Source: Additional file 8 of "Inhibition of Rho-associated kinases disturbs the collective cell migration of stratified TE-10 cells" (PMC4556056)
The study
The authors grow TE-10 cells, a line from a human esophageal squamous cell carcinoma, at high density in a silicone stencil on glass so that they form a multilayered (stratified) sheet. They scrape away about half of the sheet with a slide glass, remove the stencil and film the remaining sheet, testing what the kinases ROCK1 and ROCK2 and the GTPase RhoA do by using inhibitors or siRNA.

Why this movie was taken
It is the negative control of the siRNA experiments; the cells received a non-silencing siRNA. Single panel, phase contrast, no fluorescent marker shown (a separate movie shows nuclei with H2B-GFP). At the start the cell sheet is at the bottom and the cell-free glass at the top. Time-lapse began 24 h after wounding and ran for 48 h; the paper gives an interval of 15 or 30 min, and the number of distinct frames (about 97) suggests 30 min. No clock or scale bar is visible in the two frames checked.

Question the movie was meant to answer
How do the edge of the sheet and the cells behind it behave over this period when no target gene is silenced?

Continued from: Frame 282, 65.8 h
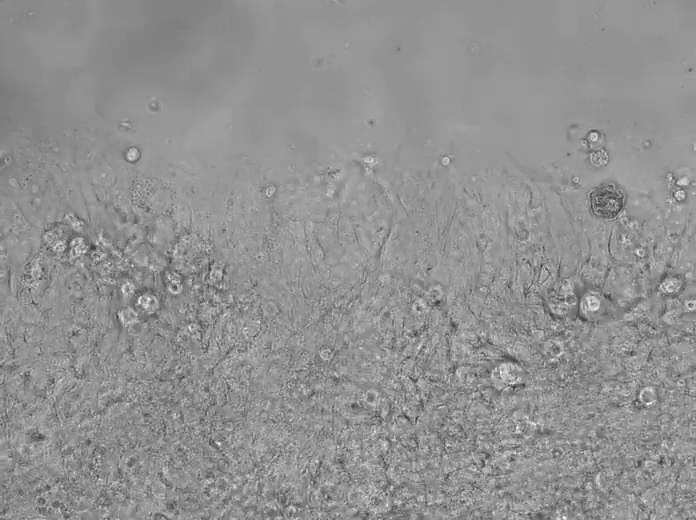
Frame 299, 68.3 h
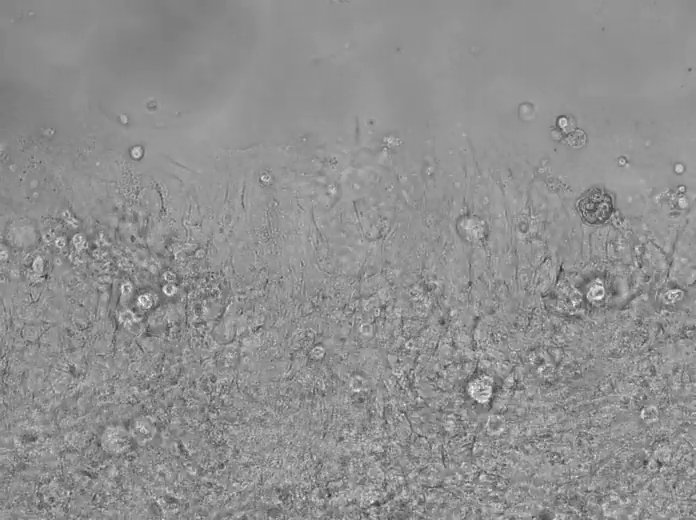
The front is still spreading while parts of the multilayer behind the slower margin now slip back, so front and rear briefly move apart. Nuclei there, seen in the companion H2B-GFP recording, retreat by only about a tenth of a nuclear length while the rest of the sheet creeps forward. The ring-shaped cell far back retreats much farther and the granular sphere moves backward and sideways, so both probably also slide over the layer; debris on the glass stays put. The dark streaks beside the sphere fade by 67.1 h, as released tension might cause, though focus could contribute.

In the middle, the tent-like border dissolves, its apex clump moves forward and sideways, and a straight process reaches ahead. Parallel streaks across the flat border, with nuclei elongated the same way, suggest basal cells stretching in the direction of travel.

Just behind the central front, a cell rounds up by 67.1 h around a chromatin plate and stays tethered, so it is in mitosis. Deep behind the leading flank, a pale oval appears at 67.4 h and is two spheres by 68.3 h, suggesting division, though blebbing remains possible.

The two round cells beyond the slower margin pivot and drift over the glass without lamellae, supporting loose attachment.

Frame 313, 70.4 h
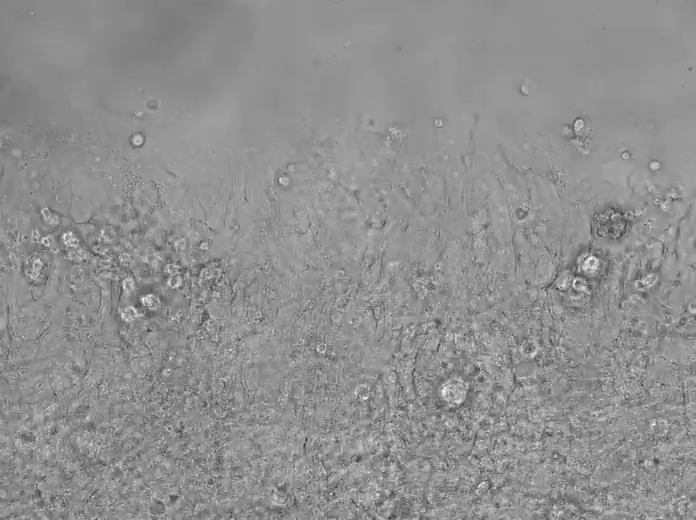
Cell division feeds the spreading edge here, and the cells behind it move forward again. The tethered cell that had rounded up behind the central front is two stacked bodies by 69.0 h and has largely flattened by 70.4 h; the chromatin plate it carried beforehand, seen by H2B-GFP in the companion recording, makes this mitosis and respreading rather than swelling. The two spheres deep behind the leading flank also fade, which fits respreading, but focus could contribute.

Fine processes still reach over the glass and the front's clump gains a little. Nuclei at every depth follow, fastest near the front and more slowly behind, so the brief slip behind the slower margin has ended. The ring-shaped cell far back goes backward and the granular sphere mainly sideways against that flow, which suggests bodies sliding on the sheet rather than a rear that fails to follow.

At the slower margin, the bright rounded cell moves forward and its neighbour pulls into a pointed shape, suggesting local tension. The large dark cell instead slips back, again supporting loose attachment. Beyond it, a bright, lobed process stretches out at 69.0 h, broadens, and is gone by 70.1 h, probably through failed adhesion and retraction, or shedding.

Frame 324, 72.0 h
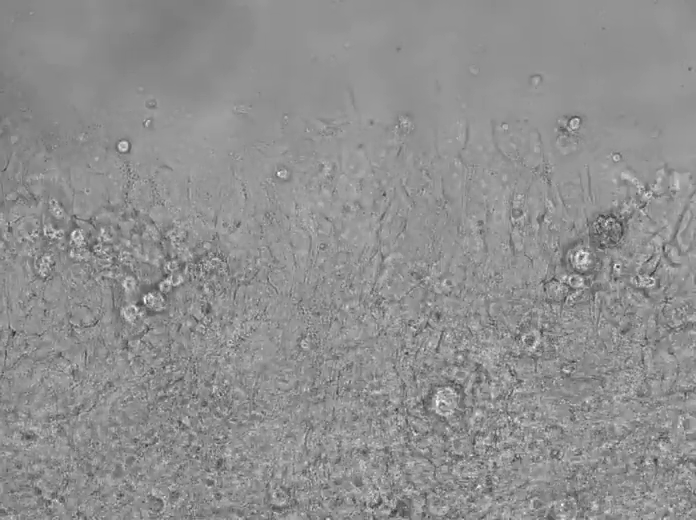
At the end of filming, the front is still spreading and the cells behind it still follow, more slowly with depth. At the central front, the clump edges forward and new straight processes and thin, angular outlines, probably lamellae, reach farther over the glass, while debris on the glass stays put. Dark parallel processes become clearer across the flat border, where nuclei in the companion H2B-GFP recording are elongated along the direction of travel, so basal cells probably align with it. The leading flank's rounded cells move only slightly.

At the slower margin, the bright rounded cell and the oval cell behind it go forward. The multilayer's granular sphere slips backward and sideways, mainly after 71.0 h, against nuclei around it that move forward, and the large dark cell also drops back; both are probably loose. Beyond it, a beaded, lobed process extends from 71.4 h and branches by 72.0 h, repeating the earlier one; fragile adhesion or blebbing could explain both.

Overall, this control sheet advances from the start of filming without closing the wound or visibly scattering into migrating single cells. That fits protrusion balanced by adhesion and contractility, but RhoA–ROCK activity is not measured here.

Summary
TE-10 cells move as a stratified sheet. Basal cells probably protrude and adhere to the glass, while junctions and actomyosin contractility, which RhoA and the ROCKs would support, hold cells together and transmit pull rearward. None of these molecules is labelled here. The companion H2B-GFP recording shows the same field and supplies the nuclear evidence.

The sheet advances from 24 h onward. An apparent pull-back before about 26.5 h is movement of the dish, because debris on the glass shifts with the tissue. Advance is steady to about 54 h, then slower, with a near-stop of the deep layer at 63–68 h. One flank leads, though its lead shrinks as the slower margin and the middle catch up. From 48.5 h a leader cell runs ahead of the central front. Nuclei in the flat border become elongated along the direction of travel.

Chromatin figures confirm repeated division at and near the front, including multipolar divisions at 31 and 34 h. Round bodies drifting over the glass look like shed cells; one has compact, bright chromatin.

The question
With no gene silenced, the edge advances as a continuous, uneven front, by about ten nuclear lengths in 48 h, without closing the wound or visibly scattering into migrating cells. The cells behind also move forward, as a gradient: for much of the movie, nuclei more than six nuclear lengths back travel at roughly half the front's speed. The one clear reversal, behind the slower margin at 66–68 h, is only about a tenth of a nuclear length. Loose rounded bodies on top often move differently and are poor markers.

The movie, read with its nuclear companion, answers both parts. It does not resolve which layer each nucleus is in, and alone it cannot show what RhoA or the ROCKs contribute.

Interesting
1. Two front cells divided into three and four bodies from Y-shaped chromatin plates, and the four were soon enclosed by one rim again. Polyploid cancer cells often divide this way (PMC6721694). The plates are clear; refusion is likely, not proven. A membrane marker with labelled centrosomes would test it, and nuclear counts would show whether giant cells gather at the front.

2. One central cell left its neighbours at about five times the speed of the nuclei behind (48.5–51 h), then slowed while the sheet filled in behind it. It may have led that stretch, or simply met little resistance. The movement is clear, the role a guess. Laser ablation of such a cell, with traction imaging, would distinguish these.

3. Between 54.6 and 72.0 h, the multilayer's granular sphere shifted about four nuclear lengths sideways with no net advance, while nuclei around it moved about one nuclear length forward and far less sideways. Upper layers may shear over basal cells, or one loose cell may roll. The mismatch is measured; layer shear is a guess. Confocal tracking of sparsely labelled nuclei by layer, with E-cadherin perturbation, would distinguish them.

